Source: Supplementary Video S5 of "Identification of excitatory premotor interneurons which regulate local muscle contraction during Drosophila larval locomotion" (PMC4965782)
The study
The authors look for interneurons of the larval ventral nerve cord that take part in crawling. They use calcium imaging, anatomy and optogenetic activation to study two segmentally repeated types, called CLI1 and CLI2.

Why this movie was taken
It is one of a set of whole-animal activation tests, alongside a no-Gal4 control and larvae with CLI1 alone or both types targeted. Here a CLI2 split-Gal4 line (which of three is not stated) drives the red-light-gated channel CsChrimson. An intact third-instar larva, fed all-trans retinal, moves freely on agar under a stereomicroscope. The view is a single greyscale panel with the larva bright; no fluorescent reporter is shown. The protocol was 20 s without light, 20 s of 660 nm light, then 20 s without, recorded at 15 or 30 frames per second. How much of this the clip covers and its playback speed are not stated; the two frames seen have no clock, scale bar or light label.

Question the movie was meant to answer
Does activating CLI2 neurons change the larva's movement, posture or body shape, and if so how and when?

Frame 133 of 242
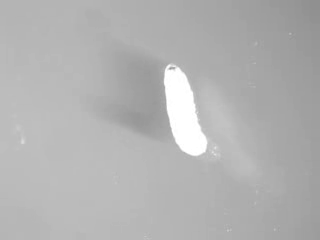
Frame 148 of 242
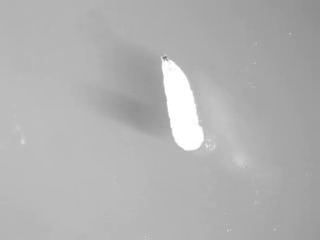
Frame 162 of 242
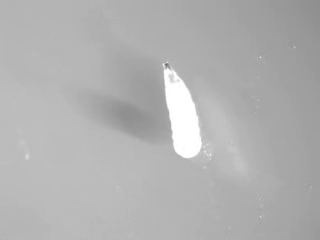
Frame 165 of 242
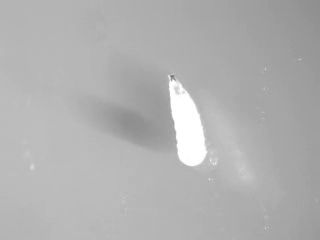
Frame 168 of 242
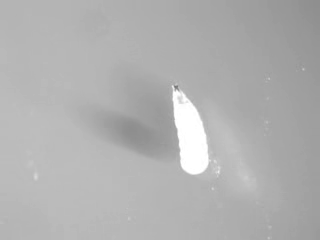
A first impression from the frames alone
A stepping rhythm survives sustained body shortening, with small strides. Seen: head pushes begin near 133, 155, 187, 206 and 233, with tail pull-in between them, while the body stays shorter than at any time in the dark. The intervals (about 19 to 32 frames) are no longer than the roughly 34-frame dark stride. Inference: raised tone limits stride size more than it limits rhythm generation, so CLI2 may act downstream of, or in parallel with, the rhythm generator. Some pushes may instead be head probing that is not coupled to a full body wave.

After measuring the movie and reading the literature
Head thrusts continue in a light-contracted larva
While light activated its CLI2 nerve cells, one fly larva stayed shortened by about a quarter but thrust its head forward five times, and only the last two thrusts followed a visible tail-to-head shift of the body.

What cannot be settled comes first. There is one CLI2 larva and five pushes, and only its outline is visible. Segmental muscle activity, the test the claim needs, was not recorded. My fold measurement did not resolve waves in the dark phase or in the control movie.

With light on from frame 123, the larva draws in its tail and shortens from 121 to about 91 px, reaching 84 px near frame 186 and 98-99 px by the end, always below its dark range of 120-137 px. After correcting for stage movement, the mouth hooks step forward five times, from about 132, 156, 187, 206 and 231. All five of the first reader's times hold. Intervals average 25 frames but are irregular; dark strides were about 30-37 frames. Three of five pushes are clearly smaller than dark steps; the first and last are not. The body still gains about 0.3 body lengths from frame 145, so 'halted' is approximate for this animal.

Does a stepping rhythm survive? Two of five pushes (4 and 5) follow a stepwise headward shift of the trunk folds, at about 192-203 and 217-231. The later one is ordered tail to head in the left-edge folds (8 of 8 timed, with a one-frame reversal) while the stage is still. The earlier one is almost simultaneous in the rear trunk, coincides with a stage move, and lags only at the front; right-edge times are not ordered for the later shift. Two of five pushes (2 and 3) have no such step, but the folds creep by totals that overlap the later steps, so a weak, slow wave remains possible. Push 1 follows the onset collapse and cannot be classed. I therefore keep a narrow claim: in this larva head thrusts continue during contraction, and trunk propagation is visible only before the last two.

The single control steps at about 24-frame intervals in dark and light. The CLI1 and CLI1/2 larvae contract and bend or sweep the head without evident forward pushes.

The source paper reports contraction, halting, tail lifting and later weakening, and Figure 6 scores contraction only. The pushes are not described. Of papers I opened, PMC3156121 is nearest in kind: head sweeping and peristalsis are separate programs. Head movement outlasting trunk propagation under tonic contraction is thus a modest new case. A circuit position for CLI2, or a cause by tone or fading drive, is inference and was not tested.

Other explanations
(1) The full rhythm runs throughout, with early waves too small or too slow to see: about 30%. For: intervals do not lengthen, the front widens before each push as in the dark, folds creep early. Against: no early fold step. (2) Early pushes are probing, not a locomotor rhythm, and later ones true strides: a sub-case of the best explanation, which outlines cannot separate from a thoracic remnant of the stride rhythm. For: irregular intervals. Against: the pushes are straight, unlike the lateral sweeps in PMC3156121. (3) Red light or visible-light arousal sets the push interval: about 10%. The control's interval is unchanged by light, though it shortens from 112.8 to 104.1 px. (4) Stage-move or saturation artefact explains the pushes: under 3%; pushes at 132 and 206-213 occur with the stage almost still. An artefact in the first trunk shift is likelier, perhaps 15%. (5) Fading CsChrimson drive lets waves return: compatible with the best explanation, not testable here.

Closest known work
Nearest opened: PMC4965782 (source): same contraction and its weakening; it does not report continued pushes or returning trunk shifts under light. That is what is left as new, in one larva. PMC3156121 (opened, passages): peristalsis and anterior head sweeping are separate motor programs in normal larvae; sweeps there are asymmetric and nothing is tonically contracted. PMC10409504 (opened, passages): stride has wave and interwave phases, and A26f activation shortens the interwave phase and speeds crawling; different cells, no whole-body contraction in the passages read. PMC6572865 (opened; searches for CLI terms and activation wording gave no match): different premotor neurons. PMC8134441 and PMC4829418: abstracts only (Canon activation relaxes muscle; A27h needed for forward waves).

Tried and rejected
Whole-image correlation for stage motion jumped and was replaced by speck tracking. Width cross-correlation gave inconsistent lags even in the dark: no evidence either way. Fold kymographs in the dark phase and control did not resolve waves, so the early null rests only on late shifts found in the same lit phase. Hook tracking in the CLI1/2 movie jumped to wrong dark spots. The idea that light speeds the rhythm was not kept: one larva, irregular intervals (19-33 frames) reaching the dark range, and a control period of about 24.

